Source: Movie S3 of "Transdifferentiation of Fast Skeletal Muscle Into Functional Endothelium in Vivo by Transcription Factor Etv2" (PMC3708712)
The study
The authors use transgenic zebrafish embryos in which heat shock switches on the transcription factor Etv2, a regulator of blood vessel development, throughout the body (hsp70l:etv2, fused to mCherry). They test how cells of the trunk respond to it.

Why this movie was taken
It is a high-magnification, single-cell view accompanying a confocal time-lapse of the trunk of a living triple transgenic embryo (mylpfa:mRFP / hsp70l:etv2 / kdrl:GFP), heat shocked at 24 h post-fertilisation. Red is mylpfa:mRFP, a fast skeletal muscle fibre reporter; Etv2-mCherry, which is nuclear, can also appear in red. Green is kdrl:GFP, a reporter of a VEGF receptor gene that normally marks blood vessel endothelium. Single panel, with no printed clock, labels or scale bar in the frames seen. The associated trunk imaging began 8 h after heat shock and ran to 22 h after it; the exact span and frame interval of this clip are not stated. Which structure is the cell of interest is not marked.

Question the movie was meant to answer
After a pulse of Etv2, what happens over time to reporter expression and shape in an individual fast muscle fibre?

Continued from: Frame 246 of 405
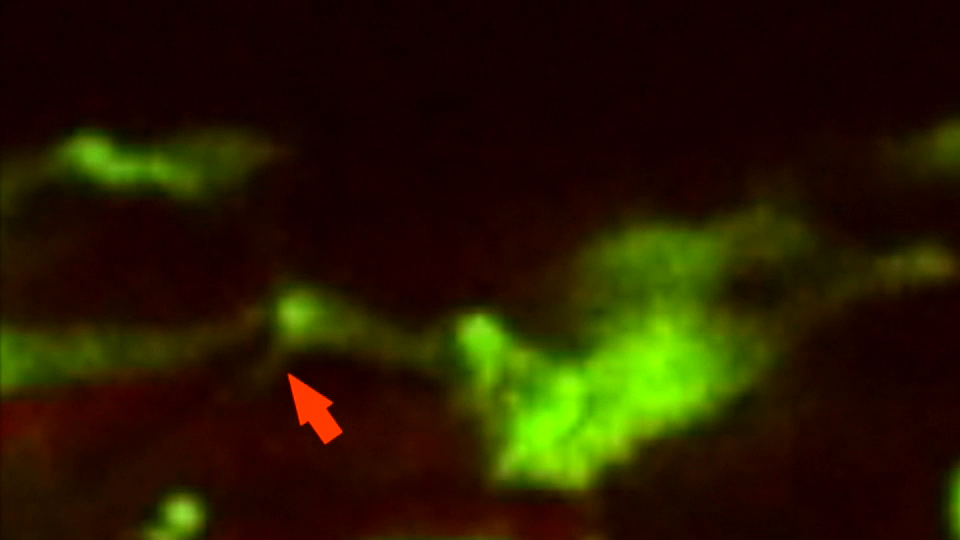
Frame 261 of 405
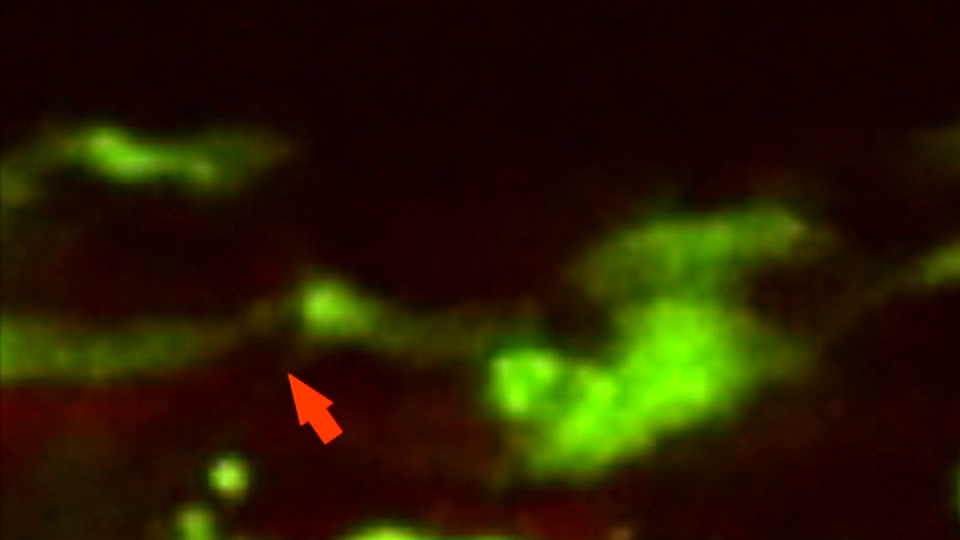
The converted fibre is pulling its cytoplasm back together while still sending out a process, so contraction and protrusion seem to operate in different parts of the same cell. In the first step, the bead-tipped arm shortens and broadens around a small dark notch. In the next, it becomes a rounded lobe against the body, the notch partly closes and the blunt lower end shrinks. Local actomyosin contraction probably drives this, though refocusing may contribute. Meanwhile the upper lobe narrows into a longer, kdrl:GFP-rich process pointing toward the far tail, without clearly joining it.

The neck now passes above the rounded lobe instead of ending in it, so their continuity is less certain than I had stated. The knob drifts with the tissue, and the neighbour's process still reaches it as a faint, tapering strand. The two may be tethered, but overlap is still possible and no junction is resolved.

The small sphere moves further than the surrounding cells and is followed by a second, while a larger, very bright kdrl:GFP-positive body appears below. These may be loose cells or fragments of native vessels, which break up into similar beads in the companion heat-shocked embryo.

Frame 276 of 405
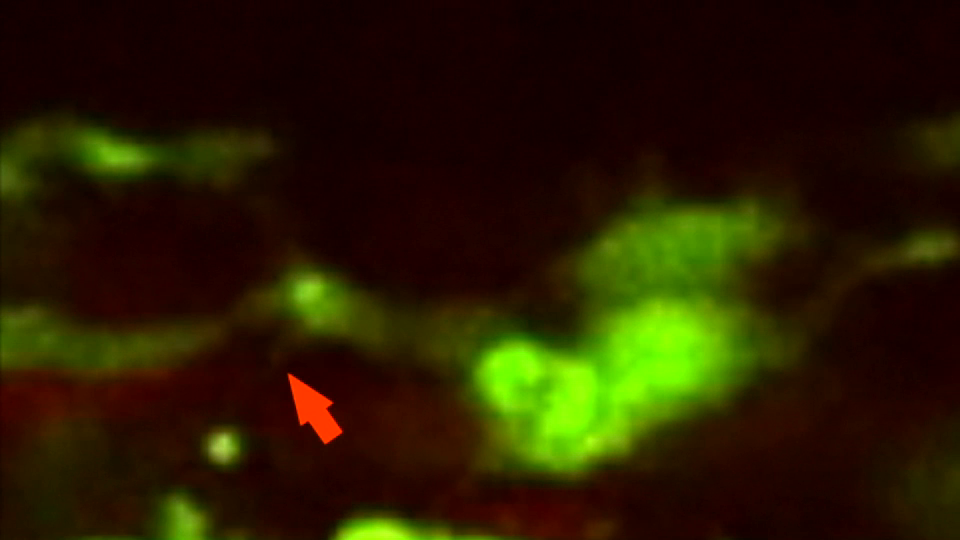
The converted fibre is dividing its dense body into lobes, while its thinner parts keep probing outward. In the first step, a dim cleft appears between the main mass and the lobe beside the neck. In the next, the main mass rounds up and the lobe curls with adjacent cytoplasm around the small notch, which therefore did not go on closing. Local cortical contraction and folding could produce this, as could a vacuole. Fragmentation of the multinucleate fibre or overlapping cells also remain possible, but no separation is visible.

The upper lobe broadens and briefly almost reaches the far tail, then becomes shorter and blunter with faint, fine spikes along its outer margin. These may be actin-rich filopodia, as in migrating endothelial cells, so the long process described earlier was transient.

The knob's thread toward the upper neighbour starts to brighten, while the strand to the lower neighbour stays thin and dim. The cell therefore holds two weak links, with the upper one now gaining; no junction is resolved.

Below, the bright kdrl:GFP-positive body enlarges as more of it enters the view.

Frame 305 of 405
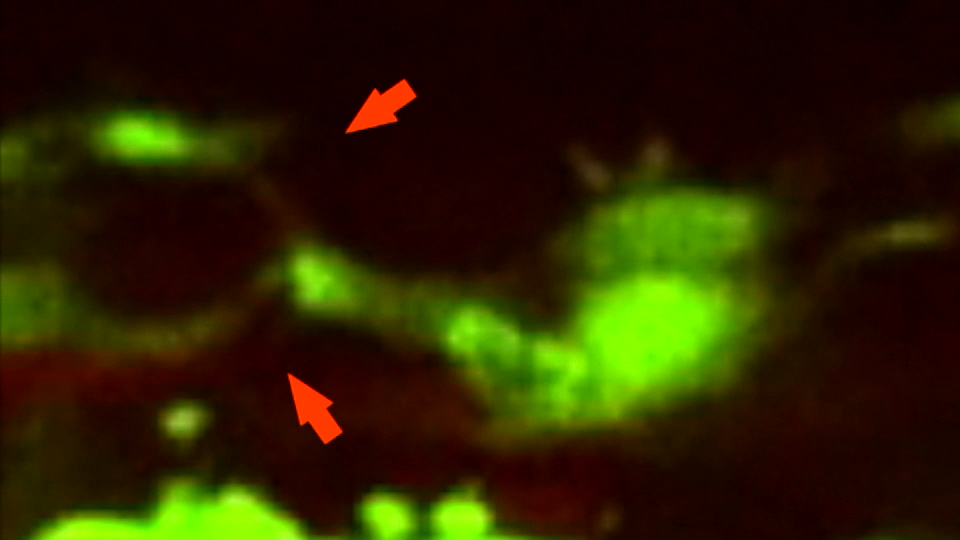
The converted fibre is drawing most of its cytoplasm into one rounded, kdrl:GFP-rich mass while its narrow end strengthens one of its links. The curled lobes beside the neck have flattened into a dimmer, uneven arm that now runs into the neck. This restores the continuity I had doubted and weakens the fragmentation reading. Cytoplasm has probably flowed from the arm into the main mass and along the neck, which carries more kdrl:GFP, although a focus change could contribute. The notch has lost its ring-like outline, so it was probably a temporary fold.

The knob's long-standing thread toward the upper neighbour, near the added arrow, brightens at successive time points into a distinct strand, while the strand to the lower neighbour stays thin. Endothelial cells use such filopodial contacts to connect [PMC6557217], but neither a junction nor a lumen is shown here. The upper lobe has broadened against the body, and two of its fine spikes are now distinct, supporting active protrusion.

The other large change is below the cell, where intensely kdrl:GFP-positive rounded bodies spread along the edge of the view. They could be disintegrating or aggregating native endothelium, as vessels fragment in the companion heat-shocked embryo, or other converted cells.

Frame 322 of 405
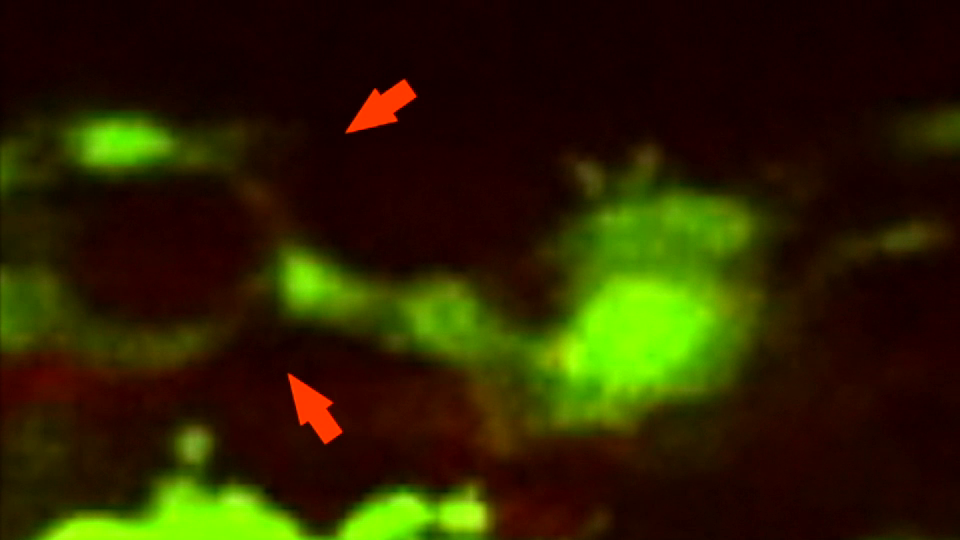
The converted fibre has drawn the broad arm beside its neck into a slender, continuous process, so it now looks like a dense cell body with one long branch. In a single time point the lower part of the arm empties of kdrl:GFP, leaving a faint strand that trails below the body, probably a retraction remnant or thin edge. This supports the earlier idea that cytoplasm is drawn out of the arm. Some remains as a bead midway along the neck, with a slightly dim centre that could be a vacuole, a fold or an organelle. Unbroken signal from the body to the knob further weakens fragmentation, though focus may contribute.

The knob's upper strand persists and is clearer again, and the lower one remains thin. Together with the neighbours' processes, they nearly enclose a rounded, GFP-poor space. This loop resembles the meshes that endothelial cells form between them. The space still carries diffuse mRFP like the muscle around it, so the loop probably surrounds or overlies muscle rather than a fluid-filled lumen, and sealed junctions are not shown. The fine spikes on the upper lobe also persist.

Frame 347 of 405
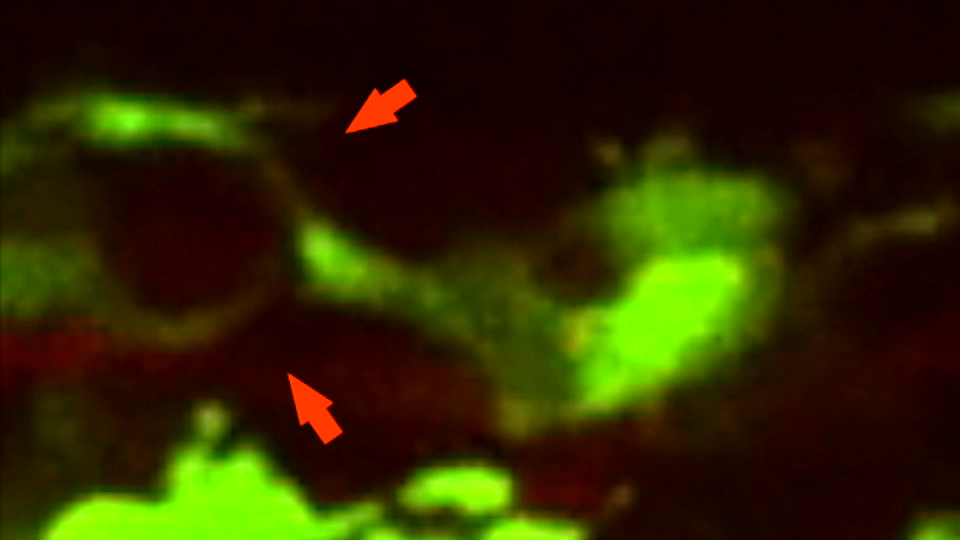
The converted fibre has spread its slender process back into a broad, thin web, so the long-branch shape was transient and the trailing strand was probably the edge of a persisting thin arm, not a retraction remnant. The midway bead is gone, and dim kdrl:GFP now fills a wedge between the neck and the dense body, as if its cytoplasm had flattened into a lamella; refocusing could contribute. The dense body has become oblique, with a sharp edge against this web, and a small GFP-poor hollow opens between web, body and upper lobe. GFP should diffuse freely within one cell, so the web is probably just thinner, but a second overlapping cell cannot be excluded.

The knob's two links now part ways. It tapers smoothly into its upper strand, which is brighter than before, while the upper neighbour flattens along the enclosed space. The lower neighbour's process narrows to a thin arc, and its join to the knob fades almost to background. The cell therefore seems to be keeping its upper contact and weakening its lower one, although a tilt out of focus could also dim the lower join. Neither junctions nor a lumen are shown.

The bright kdrl:GFP-positive bodies below enlarge and rise toward the cell.

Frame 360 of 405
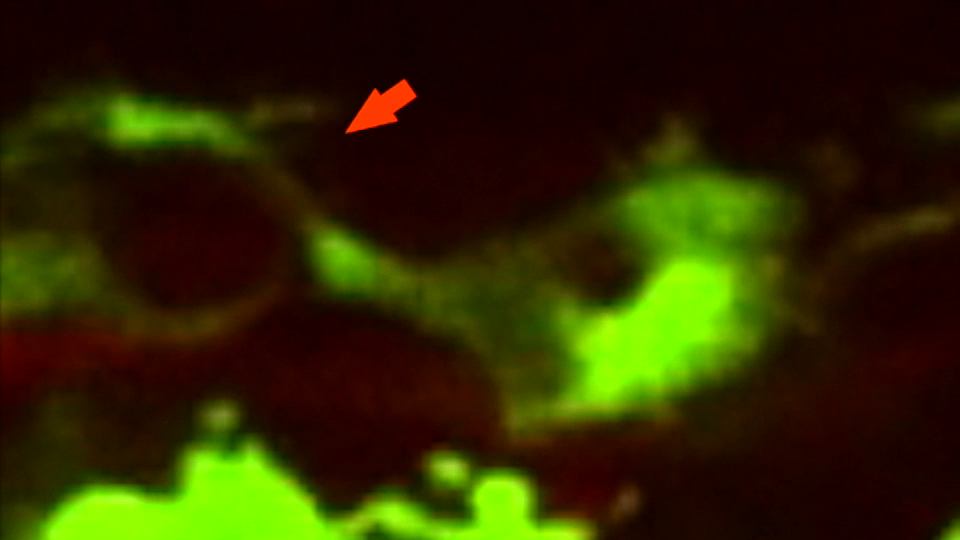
The converted fibre keeps its thin web and spreads it further, so this flattened shape has now lasted beyond one time point. The web's upper margin reaches the upper lobe as a faint kdrl:GFP edge, and its lower margin forms a sharper rim continuous with the base of the dense body. This shared outline makes one cell with a lamella likelier than two overlapping cells. Web, lobe and body now nearly surround a small dark space; it could be a gap in the sheet, a vacuole or an organelle, and does not show a lumen.

The dense body remains rich in kdrl:GFP but sends a tapered shoulder into the web, softening the earlier sharp edge. On the upper lobe, the separate outer spike is lost while a central one remains, and faint projections are visible on the far flank, consistent with filopodial turnover.

The knob's upper strand stays bright, favouring durable contact with the upper neighbour. The lower join is no longer distinguishable from the surrounding muscle signal, so the mesh is not shown to be closed on that side.

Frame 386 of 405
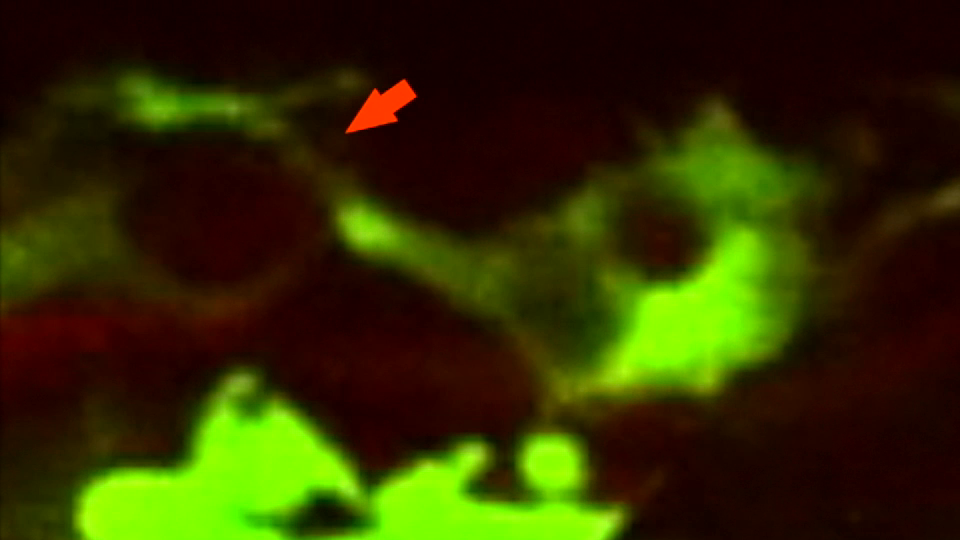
The converted fibre is holding its new flattened, branched form rather than switching shape again. The web between neck and dense body has now lasted several time points. The small dark space becomes a round hole, fully ringed by kdrl:GFP as the web's upper margin thickens and the dense body bends into a crescent around it; it enlarges slightly and then holds its size. A gap in a thin sheet or a large vacuole would explain this. Endothelial cells in single-cell tubes hollow by membrane invagination through the cell [PMC4610218], but nothing here shows a lumen. A second, paler hollow in the web may be thinner cytoplasm or an organelle.

The upper lobe sharpens to a spiky point, so protrusion continues. The knob stretches into a smoother neck, and its upper strand survives as cell and neighbours drift together, which further supports durable contact. The upper neighbour narrows and extends a clearer side process past the contact, resembling a sprouting endothelial cell. The lower join remains unresolved. Signal in the mRFP/mCherry channel, including at thin edges, is no more than in other cells of similar GFP brightness, so it no longer shows surviving muscle reporter, though a small remnant could be hidden.

The bright kdrl:GFP-positive mass below climbs toward the cell by more than the shared tissue drift.

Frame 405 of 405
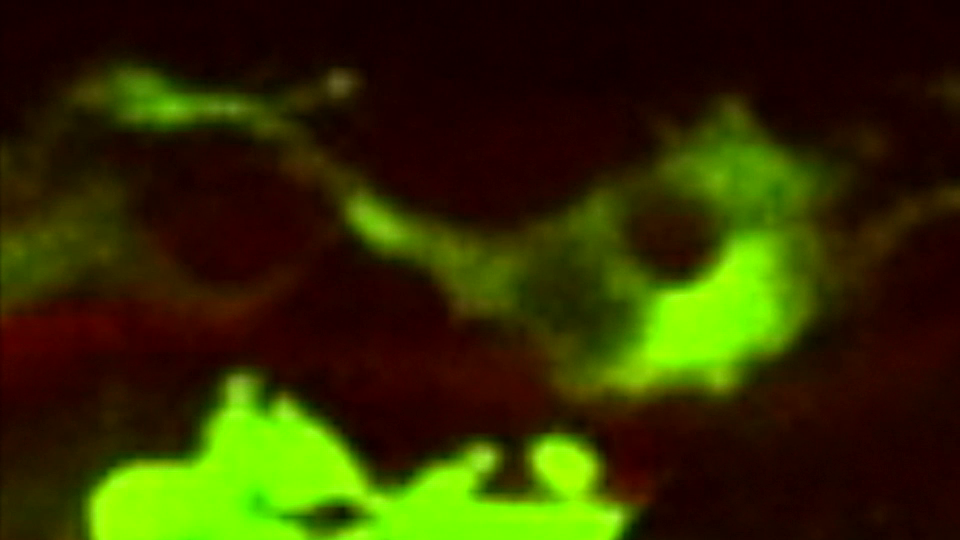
The converted fibre ends the clip still flattened and branched, but its thin edges keep remodelling. In a single step, the web's sharp lower rim and the faint tip below it disappear. A small, dim kdrl:GFP corner is left on the underside of a broader neck, with an uneven margin running to the dense body. The thin edge probably retracted as cytoplasm gathered in the neck, though refocusing could contribute. The rim was therefore less stable than my earlier one-cell argument assumed. The round hole persists and the paler hollow is better outlined, so both are probably real gaps, vacuoles or thin regions rather than passing folds; neither is shown to be a lumen.

The knob's strand now runs more continuously into the upper neighbour, strengthening the case for durable contact, while the lower join stays unresolved. Overall, this cell gained kdrl:GFP before losing its fibre shape. Its measurable muscle reporter then faded as it collapsed into a compact body, and it became protrusive and endothelial-like. Bright GFP could still hide a small mRFP remnant, and reporter fading alone does not prove that every muscle gene is off.

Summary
Heat shock forces Etv2 into a differentiated fast muscle fibre, which then apparently activates the vascular gene kdrl, fades its muscle reporter and leaves its fibre shape. The clip holds 48 time points, each repeated for about 7.5 frames until near frame 297 and about 13 afterwards, so late changes are slowed on screen. If sampled like the companion trunk movie (47 time points over 14 h), each step is about 18 min. Through frame 77 the band is straight and has essentially no kdrl:GFP. GFP rises step by step from about 84, while the band is still long. From 114 to 190 the middle swells and becomes irregular. By 212 the cell is a compact, GFP-rich body with a thin neck and lobes, and its muscle signal no longer exceeds what GFP-bright cells generally show. It then alternates between gathering cytoplasm and extending arms, probably through actomyosin contraction and actin-driven protrusion, though neither is visible. Fine spikes appear from 272, a thin web from 323 and a fully ringed hole from 361. Some changes could include refocusing or overlapping cells.

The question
The movie answers this for one cell. kdrl:GFP comes first (detectable at about 84, rising until at least 280), in a fibre still straight and mRFP-positive. Shape follows: swelling (114–152), angular body (167–190), collapse (205–212), then spikes, branches and a web. The muscle reporter holds until about 174, halves by 182–197 and is not measurable by 212, while deeper muscle keeps its mRFP. This points to real loss, with two limits: GFP contributes signal to the mRFP/mCherry channel in all cells, so a small remnant would be hidden, and dilution or focus could contribute. In the control without heat shock, fibres stay straight and mRFP-positive and do not visibly gain kdrl:GFP. The starting cell's identity rests on a dim band that could include two fibres, and vessel function is untested here.

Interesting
1. The cell may exchange partners. Its narrow end is linked to the lower neighbour by a thin strand from about 144, and a faint thread to the upper neighbour appears at 182. From 272 the upper thread brightens, and by 348 the lower join has faded to background. The change in signal is fairly certain; selective adhesion is a guess, and tilt out of focus is the main alternative. Test with a membrane reporter, VE-cadherin and ZO-1 staining, and VE-cadherin loss.

2. A round hole, fully ringed from 361, keeps its place in the converted cell to the end. It could be a sheet gap, an intracellular vacuole linked to lumen formation, or a GFP-poor organelle. The hole is probably real, its nature unknown. Test with high-resolution z-stacks, membrane and nuclear labels, and injected dextran.

3. Small kdrl:GFP-positive spheres enter from about 220, and an intensely bright lobed mass builds below from 257 and climbs toward the cell by about 100 pixels between 297 and 405, roughly three times the shared tissue drift. In the companion heat-shocked embryo, native intersegmental vessels break into similar beads, but not in the control, so fragmented endothelium is a strong candidate; converted cells remain possible. Test with photoconverted fibres and live caspase and vessel reporters, against embryos without Etv2.

